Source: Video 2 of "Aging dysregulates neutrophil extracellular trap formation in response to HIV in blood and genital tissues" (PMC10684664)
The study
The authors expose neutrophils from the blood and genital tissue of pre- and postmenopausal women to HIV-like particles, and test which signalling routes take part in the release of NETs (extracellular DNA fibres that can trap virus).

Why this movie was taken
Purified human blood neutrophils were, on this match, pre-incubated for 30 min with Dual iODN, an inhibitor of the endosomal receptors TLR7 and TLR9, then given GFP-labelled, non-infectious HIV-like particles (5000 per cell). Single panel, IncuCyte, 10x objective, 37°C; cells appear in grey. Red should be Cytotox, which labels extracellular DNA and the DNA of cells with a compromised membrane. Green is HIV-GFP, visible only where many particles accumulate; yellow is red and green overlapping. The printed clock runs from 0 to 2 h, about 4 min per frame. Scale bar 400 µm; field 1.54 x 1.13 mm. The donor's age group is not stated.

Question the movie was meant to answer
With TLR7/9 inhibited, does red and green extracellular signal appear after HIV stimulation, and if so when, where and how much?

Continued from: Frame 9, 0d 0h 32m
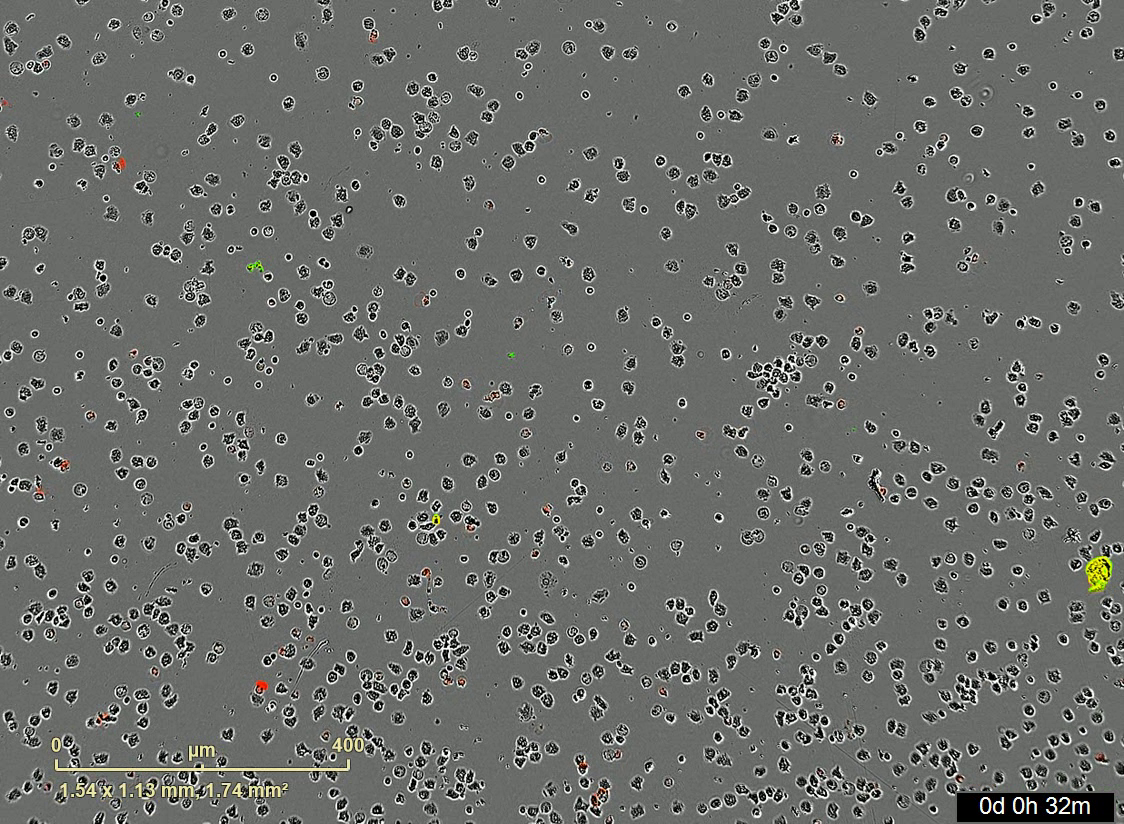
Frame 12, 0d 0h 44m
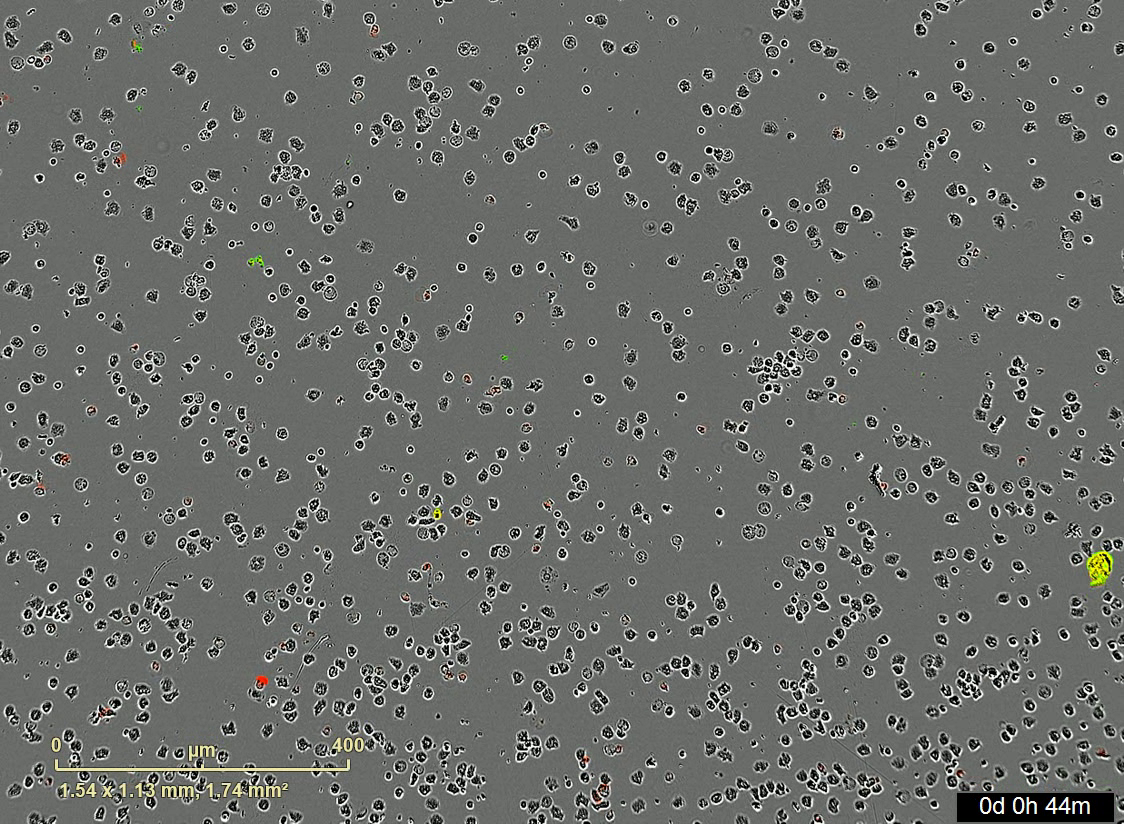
The neutrophils stay alive and adherent but are becoming quieter, with no wave of DNA release at 44 minutes. Cells alter their outlines less in four minutes than they did at 12-20 min, whereas settled dead bodies look equally still in both periods, so the slowing belongs to the cells. They have probably finished most of their spreading. Some still remodel: above the large labelled body, one cell draws out into an angular shape and another forms a pointed front, and both exclude Cytotox.

Cytotox laid down before the movie keeps fading, to well under a tenth of its first area, and only a trace marks the head of the bent strand. The compact patch that settled in the lower cell layer has lost only about a tenth of its signal since 12 min, so uniform bleaching does not readily explain the early loss. That patch neither spreads nor sends out fibres, as expected of settled dead material.

HIV-GFP is moving mainly as loose aggregates. The tiny mid-field spot shifted about a cell width and then held its place. A new speck, now with some Cytotox beside it, appeared near the upper edge at 40 minutes and lies about 40 µm away at 44, which suggests drift more than capture. TLR7/9 inhibition and a slow response still cannot be told apart.

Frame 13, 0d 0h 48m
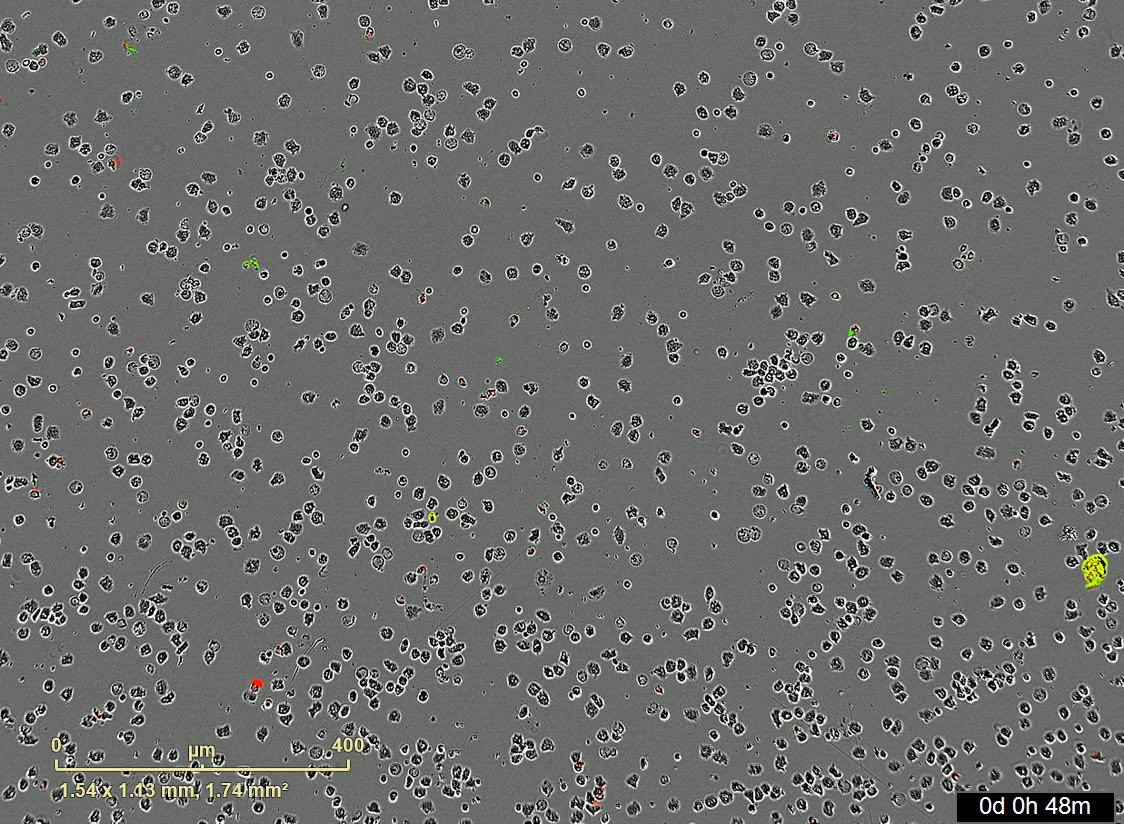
HIV-GFP has appeared against a neutrophil whose membrane was already compromised, while the rest of the population stays sealed. Near the large cell cluster, a cell that carried Cytotox at 44 minutes now has a compact HIV-GFP patch lying between it and a Cytotox-negative neighbour. Exposed DNA could have snared a virus aggregate, but there are no fibres and the Cytotox area has not spread, so chance landing beside a dead cell is equally plausible. Persistence would support adhesion; either way, it is not evidence of a new NET.

After allowing for a field shift, the mid-field and upper-edge specks keep their places, so the latter has probably settled too. The large labelled body has not grown. Elsewhere, some cells lengthen, while one pale cell in the lower layer looks rounder and flatter; it excludes Cytotox, so spreading is likelier than lysis.

The long bent strand keeps its outline with almost no Cytotox left, having been strongly labelled along its length at the start. It was probably DNA-bearing material, whose stained DNA has been digested or has lost its dye.

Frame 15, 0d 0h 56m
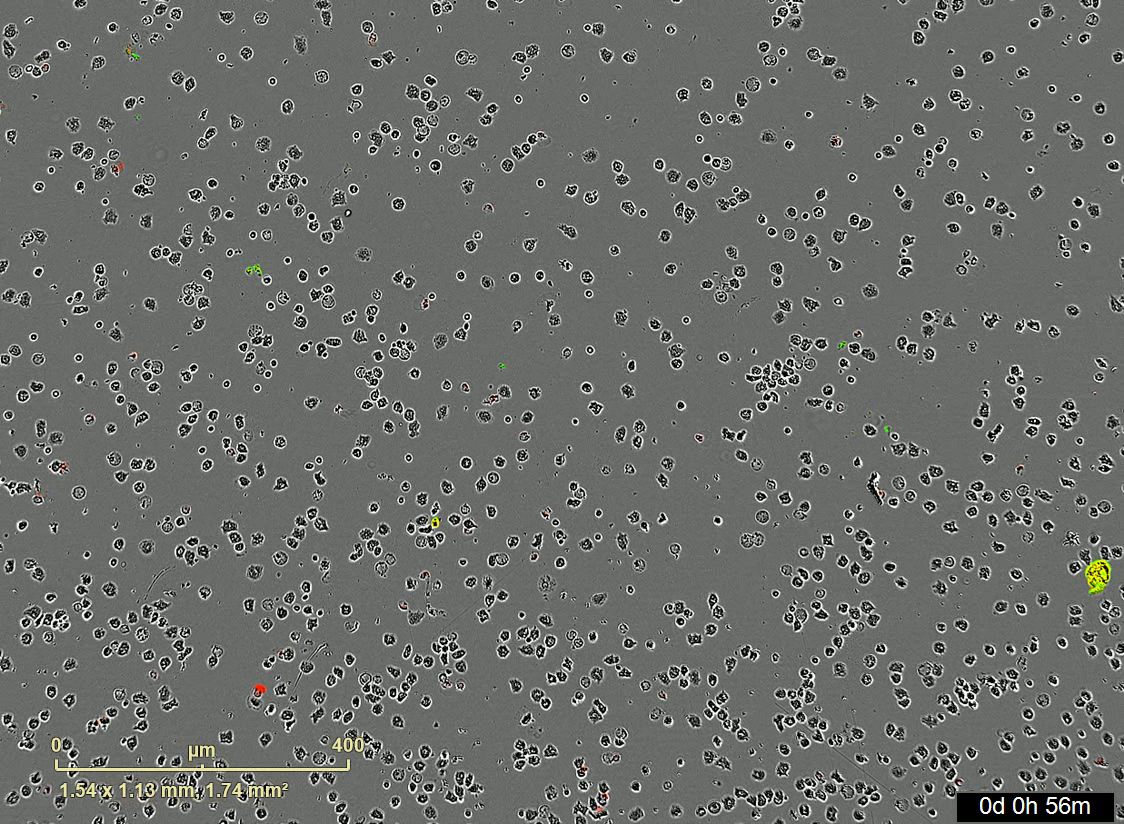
The HIV-GFP patch has separated from the neutrophil with the compromised membrane, so exposed DNA there did not hold it. Within four minutes it lay about 20 µm away, beyond the shift of the whole field, and it now rests beside another neutrophil that excludes Cytotox. The contact at 48 minutes was therefore probably a chance landing or weak adhesion. Another small HIV-GFP aggregate now lies between a neutrophil and a smaller round body, with no Cytotox overlap or visible fibre, so it too has probably drifted in.

The population still shows no wave of DNA release. In the sparse group above the large labelled body, an elongated cell has become compact while two others look rounder and paler. They probably flattened onto the plate; nuclear swelling before NET release could look similar, but their membranes still exclude Cytotox. The large body stays unchanged. Nearly an hour of quiet fits TLR7/9 inhibition or a slow response equally well.

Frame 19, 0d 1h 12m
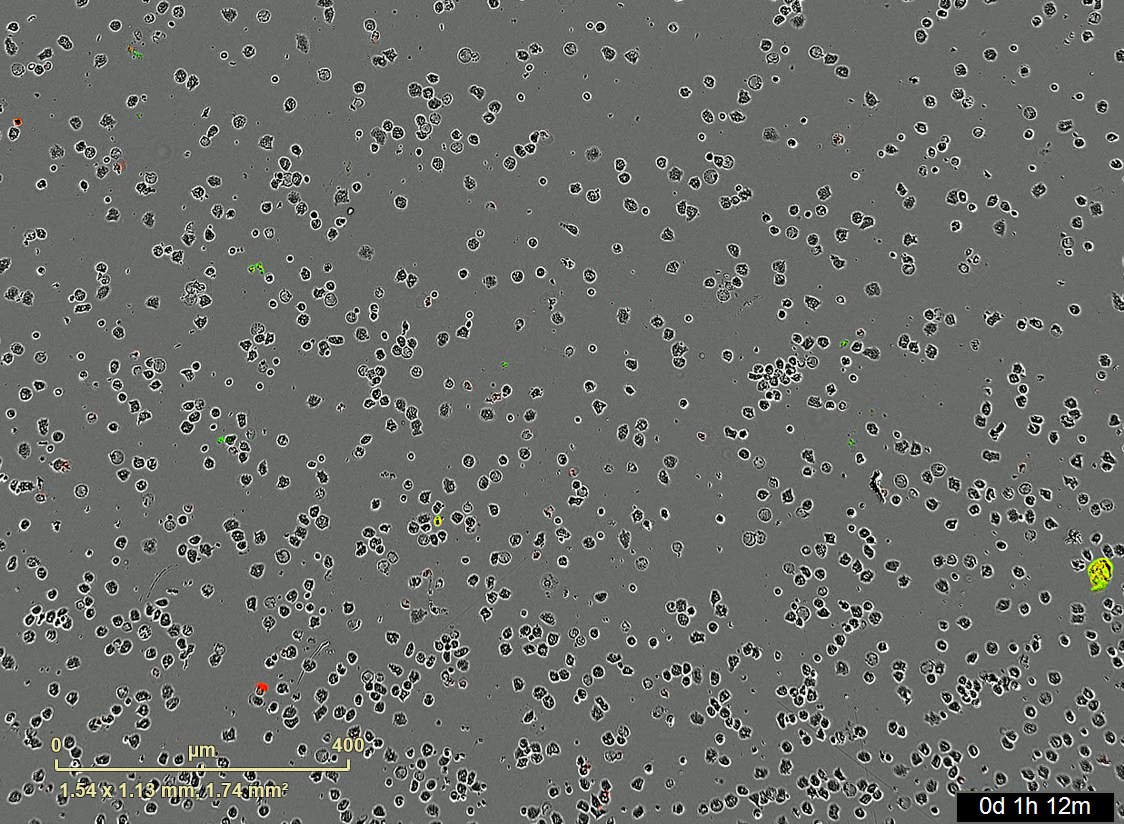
A virus aggregate has landed on a living neutrophil and stayed in contact, while the population remains adherent and sealed. HIV-GFP arrived blurred beside a small cell group at 60 minutes, then lay over a neighbouring neutrophil about 30 µm away at 64. By 72 minutes it has divided between a bright clump at that cell's margin and weaker signal over the cell body. The neutrophil may have bound it or begun to engulf it, though at this resolution signal on top of a cell looks like signal within. It excludes Cytotox, and no fibre is visible.

The small aggregate lying between a neutrophil and a small round body at 56 minutes moved 50-60 µm within four minutes and then stopped in open space, so nothing there had held it. The patch near the large cell cluster has kept its place.

At the field edge, a compact Cytotox body appeared against a neutrophil at 68 minutes, where four minutes earlier there was open space, so it probably drifted in dead; its DNA is not spreading.

Near the large labelled body, a compact neutrophil has become ragged and extended. The pale, flat cells stay pale and round without admitting Cytotox, which favours spreading over imminent lysis. Population-wide NET release is still absent.

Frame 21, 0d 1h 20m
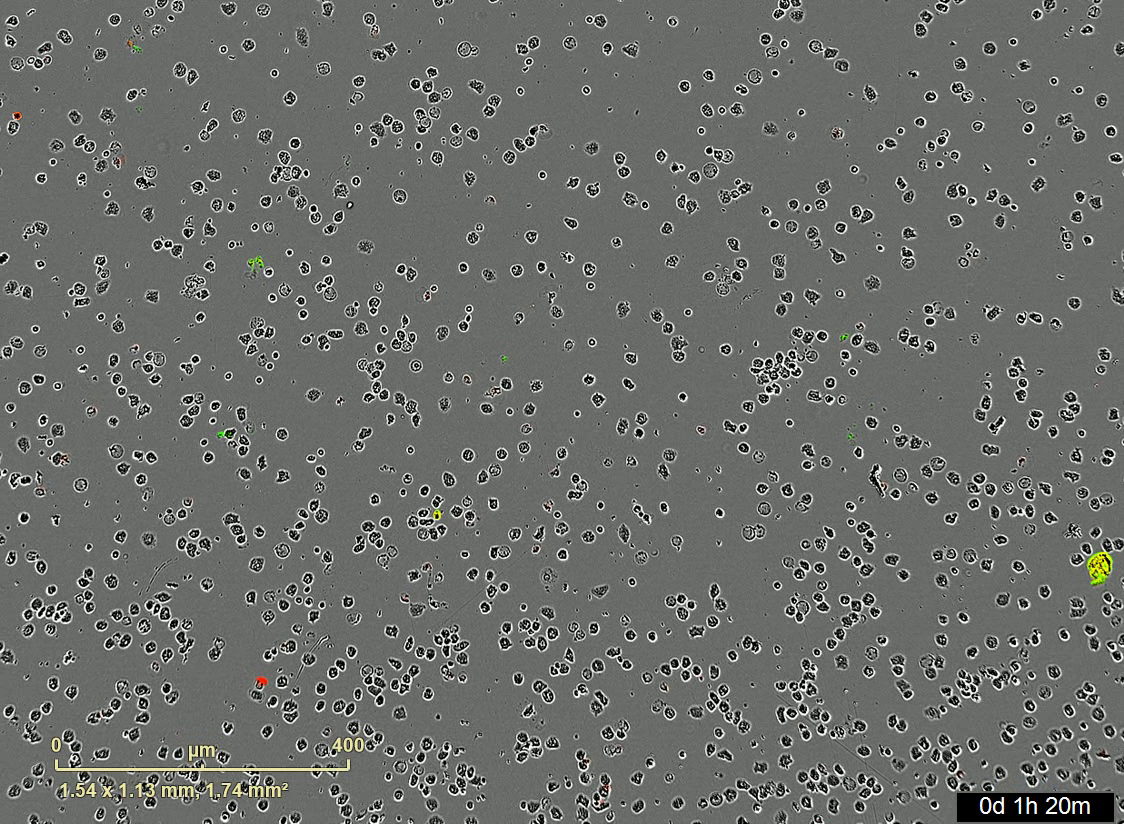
The neutrophils keep cycling between extended and compact shapes, still without a visible wave of DNA release at 80 minutes. Beside the large labelled body, the cell that looked ragged at 72 minutes has drawn in its projections and is compact again, while another in the sparse group above has stretched from a roughly triangular outline into an elongated one. Such reversals suggest continuing actin protrusion and retraction, not an irreversible step toward lysis. The pale, flat cells also persist without admitting Cytotox, which further favours spreading.

The compact Cytotox body at the field edge has now lasted about twelve minutes against its neighbour without casting fibres or spreading, so it is probably settled dead material whose DNA stays confined.

The neutrophil that met an HIV-GFP aggregate still carries it, partly at its margin and partly over its body, and remains sealed; firm binding or uptake is likelier than chance contact. The other settled aggregates hold their places. Beside the older HIV-GFP clump a faint, blurred mass has appeared within about 20 µm, probably a loose fragment hovering above the layer. The large body neither grows nor visibly triggers lysis in its neighbours.

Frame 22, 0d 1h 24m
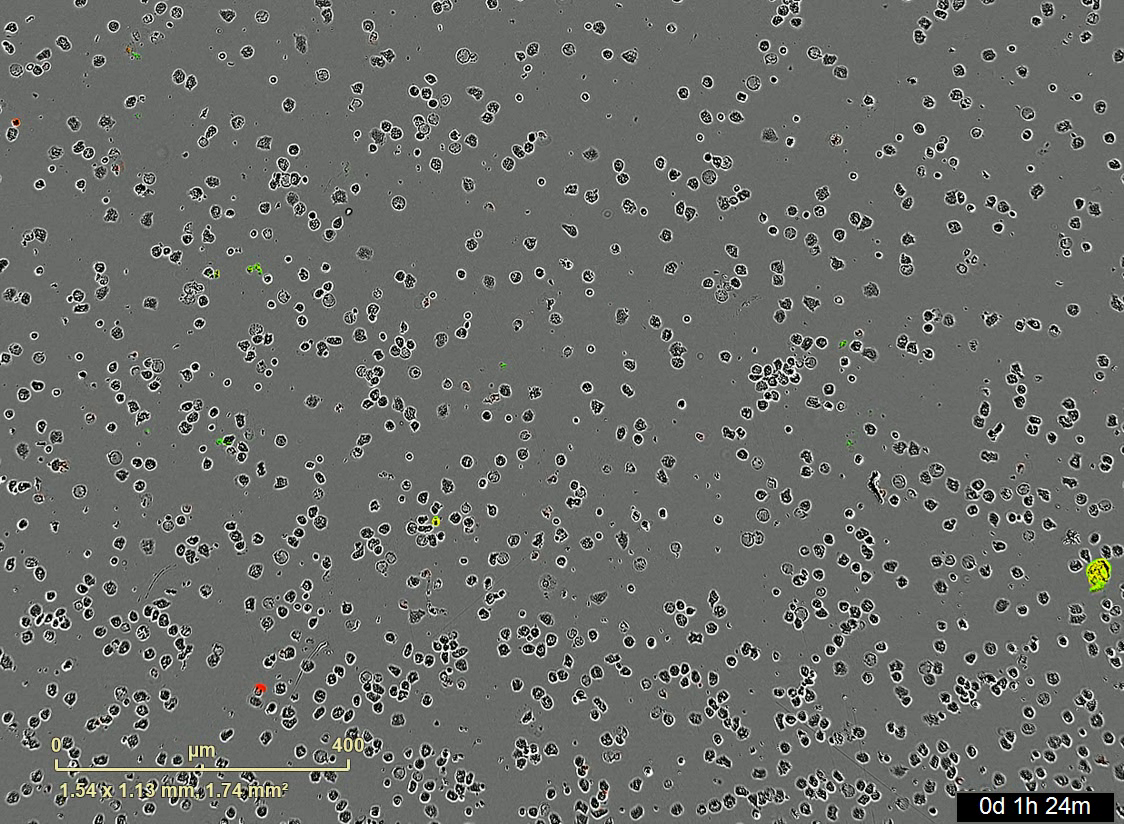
A second neutrophil has met a virus-associated aggregate. The blurred mass seen beside the settled HIV-GFP clump at 80 minutes has gone, and a small aggregate carrying both HIV-GFP and Cytotox now lies directly against a neutrophil about 50 µm away; these are probably the same fragment, which has drifted and sunk. The cell's interior excludes Cytotox, so the label belongs to the arriving material, not to DNA that this cell has released. Another small HIV-GFP aggregate has appeared in open space, also probably drifting.

The population remains adherent and sealed, with no new release of DNA at 84 minutes. Most cells keep their neighbours and change outline only slightly; one isolated cell below the sparse group has become more pointed, consistent with local actin protrusion. The pale, flat cells still exclude Cytotox, again favouring spreading over a step toward lysis.

The large body carrying HIV-GFP and Cytotox keeps its extent and place, but its dark internal texture has rearranged. Loosely packed material may be shifting inside it, although a small focus change could do the same; no fibres emerge. The other settled aggregates stay put.

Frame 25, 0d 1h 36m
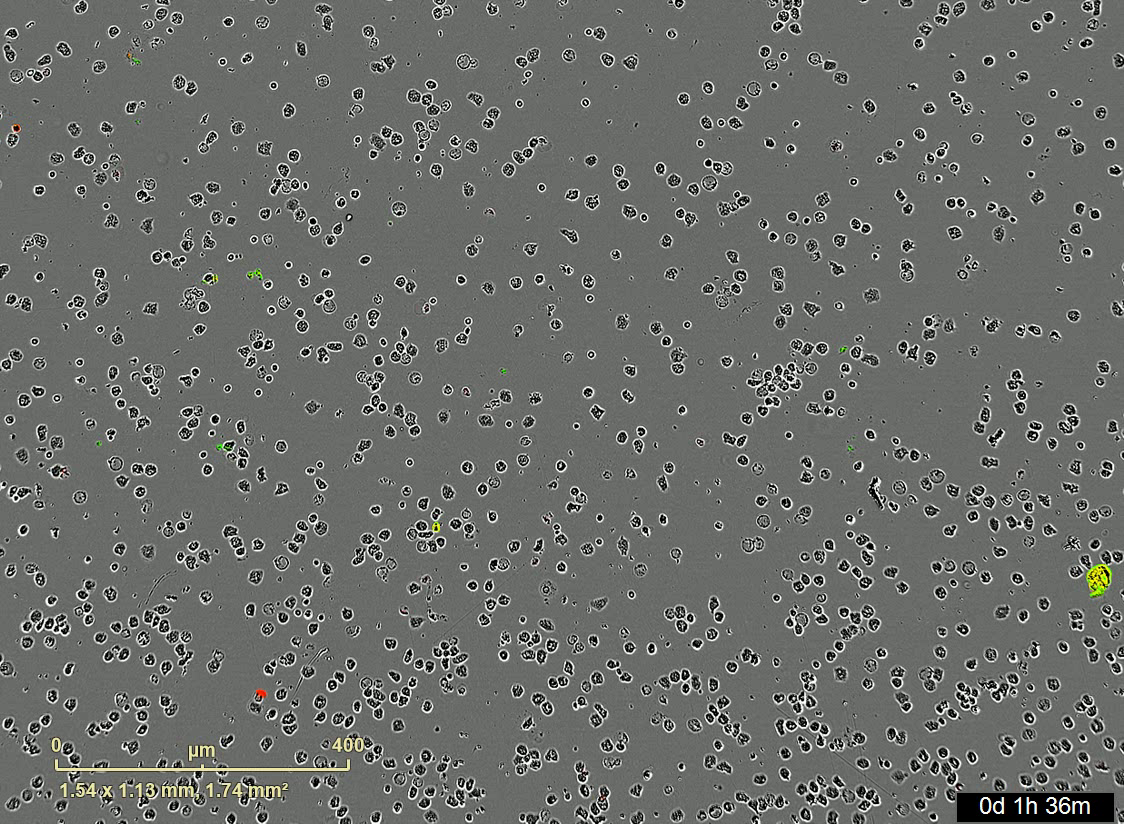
The neutrophils stay alive, adherent and sealed, with no new DNA release at 96 minutes, and most now barely change outline between frames. In the sparse group above the large labelled body, a small compact cell has become broader and ragged, consistent with local actin protrusion, while the pale, flat cells persist without admitting Cytotox.

The aggregate that landed against a neutrophil at 84 minutes has stayed there: one flank of the cell carries both signals and the opposite margin now carries a little HIV-GFP. The cell has probably bound the material and may be spreading it over its surface, or a second fragment may have stuck. No fibre is visible and the cell interior excludes Cytotox.

The other new HIV-GFP aggregate moved sideways about 50 µm in four minutes, then about 15 µm, then held its place. Since its neighbours did not move with it, it was probably loose, carried by fluid until it caught on the plate.

Faint Cytotox on several small bodies dims further, continuing its steady decline without any loss of sharpness; dye loss, bleaching or DNA digestion fits better than focus or membranes resealing. The large body neither grows nor casts fibres. The response remains absent or slow, and TLR7/9 inhibition is still only one possible reason.

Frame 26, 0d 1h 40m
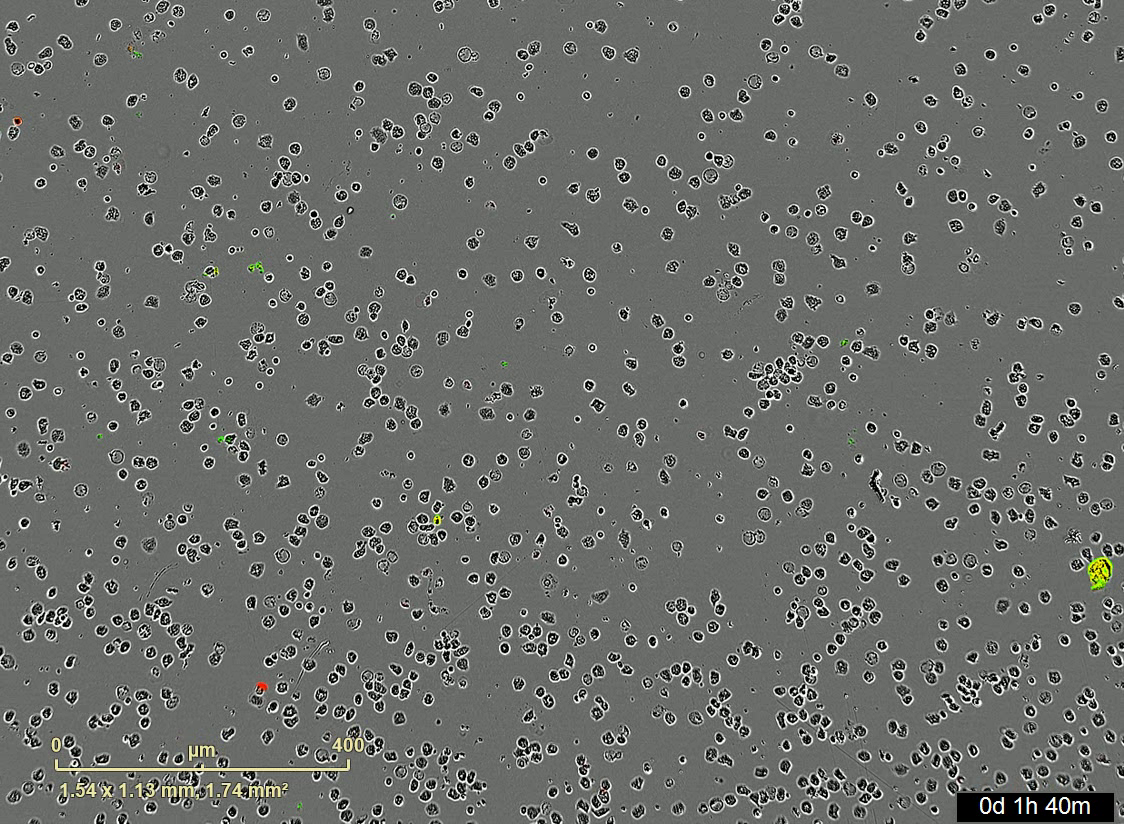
The neutrophils stay adherent and sealed, with no new DNA release at 100 minutes. With the shift of the whole field removed, almost every cell keeps its neighbours. In the sparse group above the large labelled body, one ragged cell has drawn into a more angular shape with a pointed end and still excludes Cytotox, consistent with local actin protrusion rather than lysis. A spiky, branched body just beside the large one is also Cytotox-negative and has kept the same form since early in the movie, so it is probably debris and neither exposed DNA nor a living neutrophil.

The established HIV-GFP aggregates hold their places. Two of them still lie against neutrophils that exclude Cytotox, so sustained contact with concentrated virus has not ruptured those cells. A faint speck near the lower edge is probably another loose fragment. The large body's internal texture has shifted again within an unchanged outline, so it still does not spread. This long quiet is what effective TLR7/9 inhibition would predict, but an uninhibited comparison is still needed.

